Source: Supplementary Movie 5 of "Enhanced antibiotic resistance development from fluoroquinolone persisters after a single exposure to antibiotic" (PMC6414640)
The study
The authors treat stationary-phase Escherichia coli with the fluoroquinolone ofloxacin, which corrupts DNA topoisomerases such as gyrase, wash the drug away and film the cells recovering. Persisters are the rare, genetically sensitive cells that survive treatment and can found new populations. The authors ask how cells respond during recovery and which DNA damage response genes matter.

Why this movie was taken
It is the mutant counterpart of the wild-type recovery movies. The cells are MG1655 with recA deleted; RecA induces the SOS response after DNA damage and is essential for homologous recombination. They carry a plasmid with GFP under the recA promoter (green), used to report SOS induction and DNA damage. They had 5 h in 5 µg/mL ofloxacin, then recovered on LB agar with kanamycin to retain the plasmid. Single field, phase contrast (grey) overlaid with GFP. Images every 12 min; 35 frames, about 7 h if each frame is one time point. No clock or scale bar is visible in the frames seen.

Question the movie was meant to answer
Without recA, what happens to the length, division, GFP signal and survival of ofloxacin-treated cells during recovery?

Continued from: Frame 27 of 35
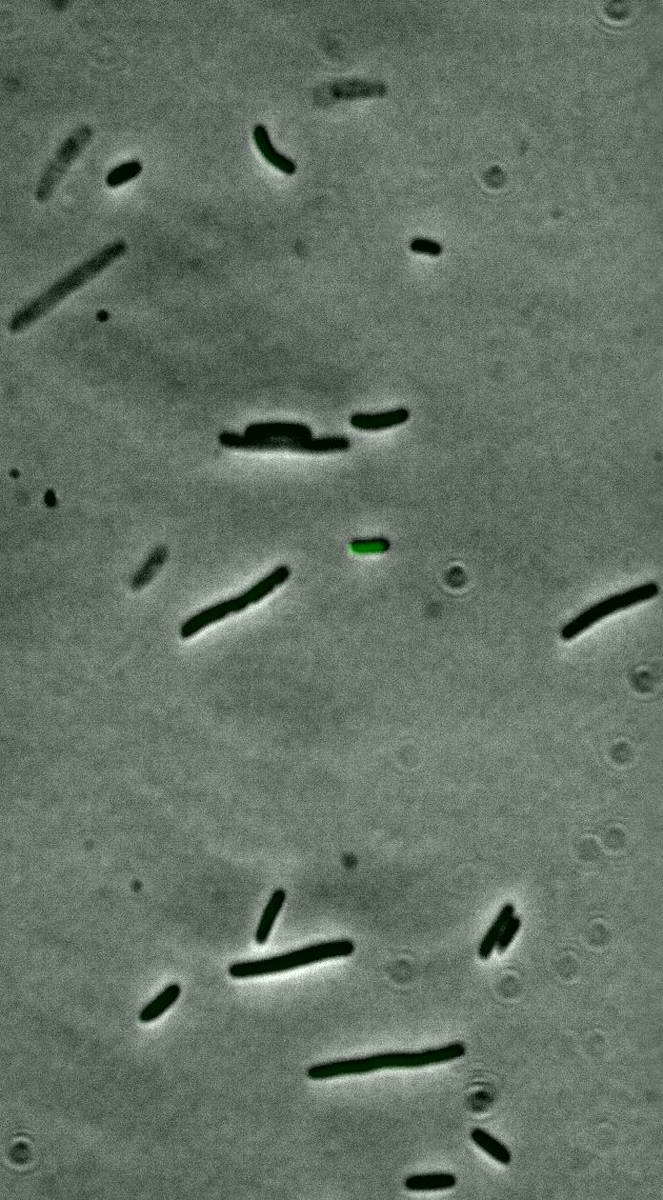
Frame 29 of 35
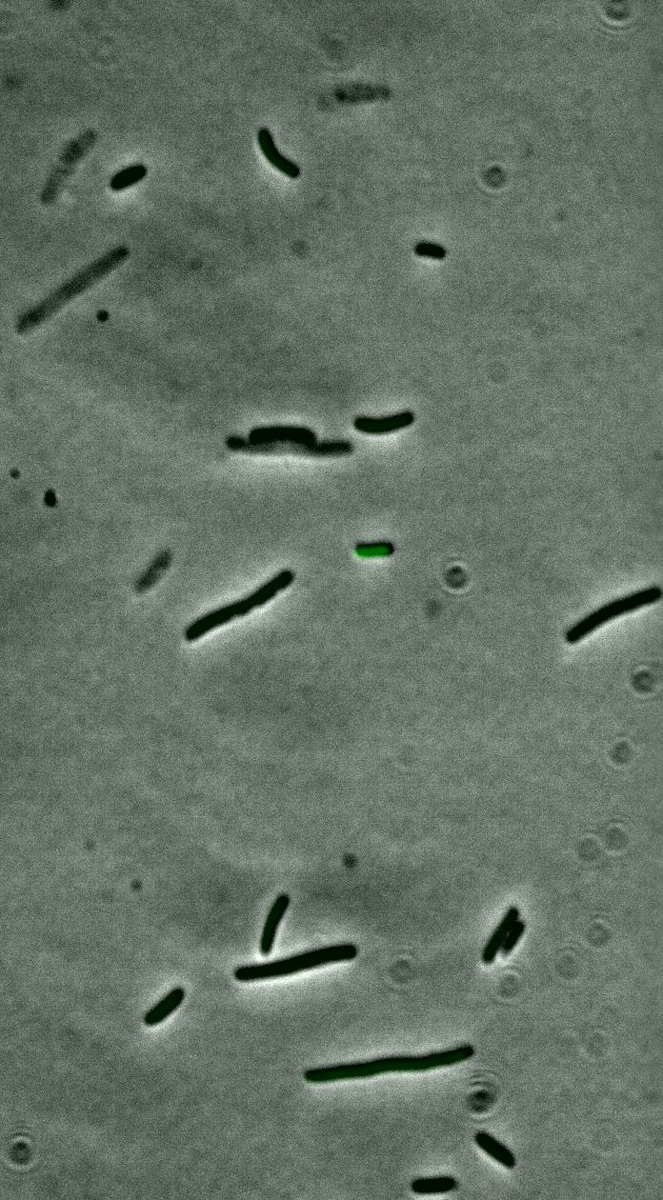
The RecA-less population keeps shrinking towards a few growing cells, while failing ones lose their contents. By about 336 minutes the lower cell of the side-by-side pair has paled further, now including its ends, and has not re-swollen, which makes irreversible envelope failure likely. Its slower fading, compared with the abrupt ghosts, suggests leakage through a limited breach rather than wholesale rupture.

The bottom filament still makes wall, gaining about 7% over 24 minutes without constricting, so its division block persists. The slow-growing short rod gains about 8% and bends as its lower pole nears the stalled filament, probably because that neighbour or agar adhesion resists its extension. The long rod and stalled filament stay dense but do not lengthen and go on losing GFP, so density hides a leaking envelope.

The bottom filament's recA-promoter signal rises by about a third per unit area even as the cell grows, while the inert bright rod does not brighten. The promoter is therefore being transcribed, probably at a basal rate or from more plasmid copies, since RecA-driven SOS is impossible.

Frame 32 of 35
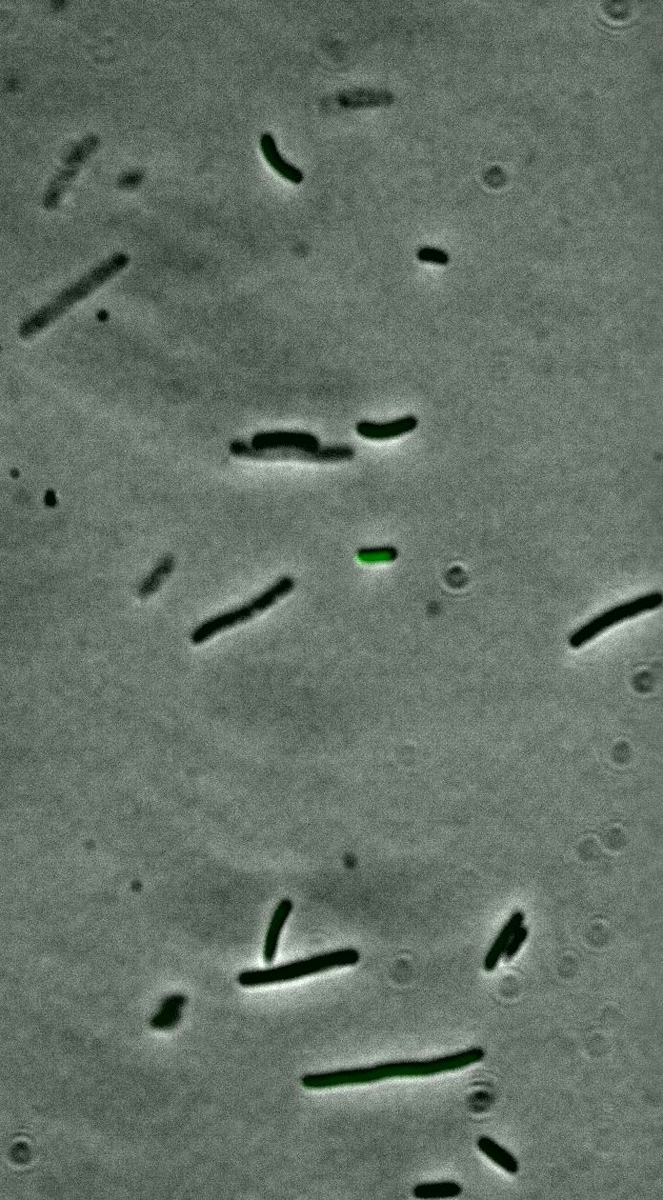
By about 372 minutes, envelope failure has reached short RecA-less cells as well as filaments. The short rod beside the upper-left ghosts stays dense until about 348 minutes, then by 360 is a small pale remnant, so its contents escaped within one interval. The rod left of the stalled filament keeps a smooth outline until 360 minutes, then becomes shorter, broader and lumpy by 372 and loses part of its weak GFP, probably from a failing wall, though it remains dense. Both had grown slowly to about 1.6–1.7 times their starting lengths, whereas the curved, GFP-bright and other static cells remain intact, so failure still tracks resumed growth. Unrepaired DNA damage may be responsible, but kanamycin acting after plasmid loss is also possible.

The long rod contracts again by about 5%, regains its notches, pales slightly and drops to background GFP, so it has emptied of soluble protein and is probably dead. The bottom filament gains about 8% in 36 minutes, somewhat slower than before, so its biosynthesis may be faltering. It still does not constrict, yet its recA-reporter signal keeps rising, by nearly half in total.

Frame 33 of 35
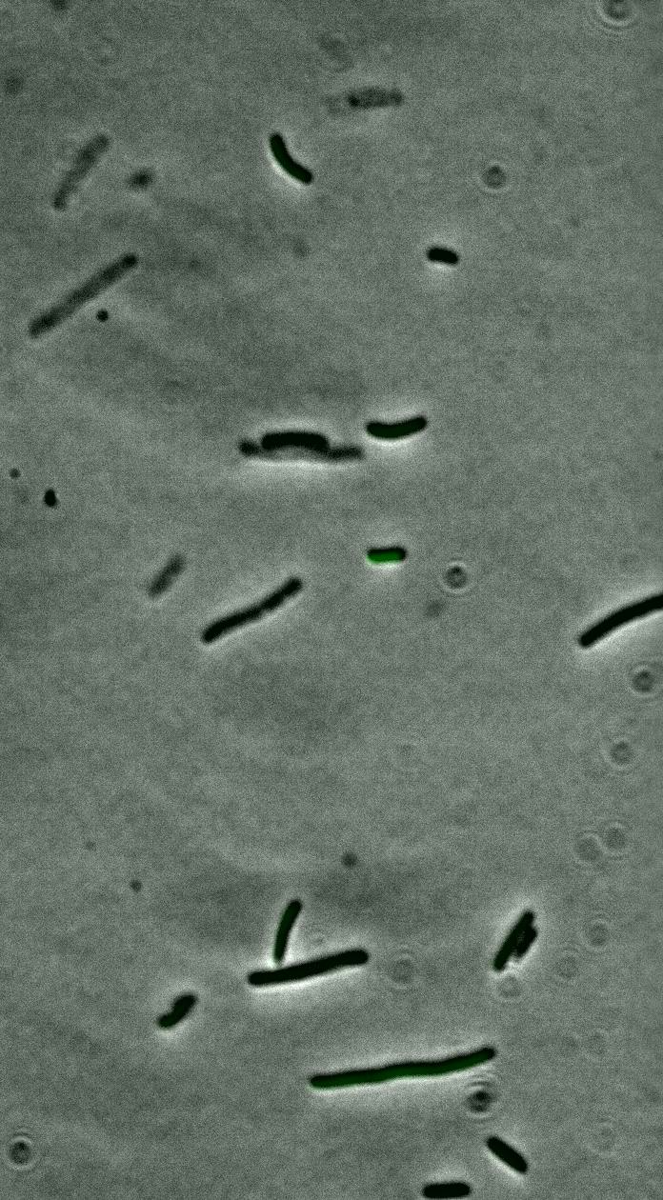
By about 384 minutes, growth among these RecA-less cells is confined to a few. The bottom filament gains nearly 3%, the same as in the intervals just before, and remains dense and unconstricted, so it is still making wall although far more slowly than in the first three hours. The longer cell of the tilted pair to its upper right also still lengthens slightly. The slow-growing short rod against the stalled filament gains nothing measurable, and the long rod stays notched, emptied of GFP and static.

The rod left of the stalled filament changes shape again: from short and broad it becomes narrower, slightly longer and bent, with a waist between uneven halves. This fits unstable turgor or a weakened cell shifting on the agar; it is not renewed growth, and the waist follows collapse, so it is not a division septum.

The topmost ghost does not clearly change. No dense cell newly lyses or divides. The bottom filament's recA-promoter GFP continues its slow rise; the inert bright rod dims abruptly without changing shape, which is too brief to interpret. The inert cells may still be dormant rather than dead.

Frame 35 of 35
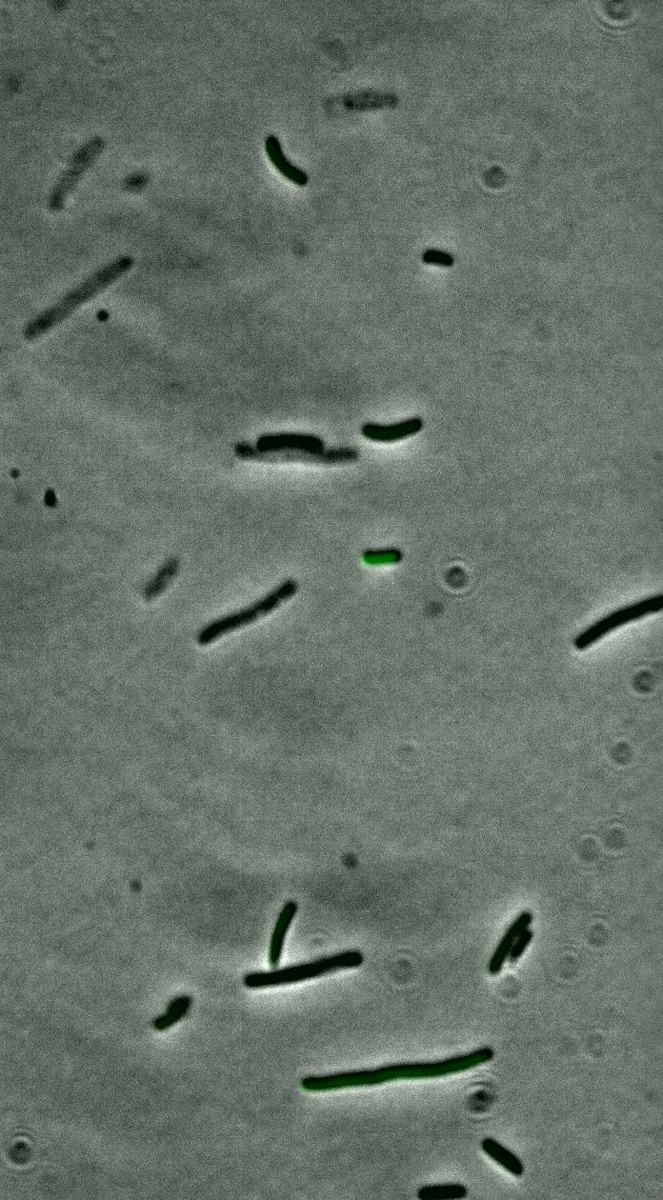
Over the last 24 minutes, to about 408 minutes, the dense RecA-less cells hold their envelopes but barely make wall. The bottom filament lengthens by only 2–3% while keeping a uniform width and showing no constriction, about half its recent pace. The longer cell of the tilted pair gains a few percent. The slow-growing short rod, the long rod and the stalled filament gain nothing measurable, and no further cell lyses.

The bottom filament again brightens in the recA reporter, by about a quarter in total, continuing a rise under way for more than three hours; the inert bright rod only recovers from a brief dip. The increase is real, but without RecA it probably reflects basal transcription or plasmid copy number rather than SOS.

Across the movie, cells resumed growth, several became filaments, and many then stalled, leaked GFP or lost their contents; none visibly divided. Filaments formed without the strong reporter response of treated wild-type cells, which suggests that chromosome damage blocks division without needing SulA, probably because RecA-dependent repair is missing. The remaining dense cells could be dead, dormant or doomed, and one field cannot rule out rare survivors or later recovery.

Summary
Ofloxacin traps gyrase and topoisomerase IV on DNA. When growth resumes, the trapped complexes can become breaks that cells normally repair through RecA, which also triggers LexA cleavage and SOS. These recA-deleted cells should do neither. Most lengthened slowly from the start, about 5% per 12 min, then about 8% from 60–190 min; a few never grew. By 132–192 min several had become filaments, widening little and never constricting. The bottom filament eventually reached about six and a half times its starting length. Failure began around 168–192 min with deformed, stalled cells. Pale ghosts appeared by 204, 228 and 312 min, and a short rod lysed by 360 min. Three filaments contracted abruptly at 228–264 min, then lost their GFP while staying phase-dark; a fourth contracted at 312 min and faded. All visible failures were in cells that had grown. By 408 min growth was slow and confined to a few cells. Unrepaired chromosomes probably blocked division and undermined gene expression, but the movie does not show DNA directly.

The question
Largely answered for this field. Without RecA, many treated cells still elongate, some into filaments, but none visibly divides or founds a microcolony. Several lose their contents (frames 18–20, 27–32) or leak GFP (frames 20–32). Untreated recA-deleted cells (Movie 6) lag similarly but then grow at about 15–20% per 12 min, divide from about 108 min and form microcolonies, so the division block and most failures need the drug; a few untreated cells also stay inert or become ghosts. Treated wild-type cells (Movie 1) make much longer filaments, up to about 18 typical starting lengths, and a far brighter reporter. By comparison filamentation and reporter response here are modest, matching the authors' description of no considerable filamentation or SOS induction and no persisters. The reporter is not wholly silent: it rises slowly in several growing filaments. The one bright rod loses more than half its signal without growing, so its GFP was inherited. Dense cells may still be dead or dormant, rare persisters could be missing from one field, and kanamycin could kill plasmid-free cells.

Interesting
First, filaments form without RecA-driven SOS (frames 12–35). An unsegregated nucleoid can block division independently of SOS and of SlmA (PMC4396457), yet ciprofloxacin-exposed recA cells continued dividing in another study (PMC12462666). I am confident of the filamentation, only moderately of the cause. Label DNA and FtsZ, and compare recA cells with recA sulA and recA slmA mutants.

Second, envelope failure takes several forms: abrupt ghosts, slow fading in the paired cell, and contraction followed by GFP loss in phase-dark filaments, one of which first re-swelled (frames 20–32). Phase darkness therefore overstates survival. The shape changes and GFP loss are clear, the mechanism is not. Film every minute with propidium iodide and a membrane-potential dye, with and without kanamycin and in high-osmolarity medium.

Third, recA-promoter GFP accumulates in growing filaments, most in the bottom one (frames 16–35), while inert cells fade. A few untreated recA cells and treated lexA3 cells, whose LexA cannot be cleaved, also become bright (Movies 6 and 7), favouring basal expression or plasmid copy number over SOS. I am confident of the rise, not of its cause. Quantify GFP against a constitutive reporter on the same plasmid.

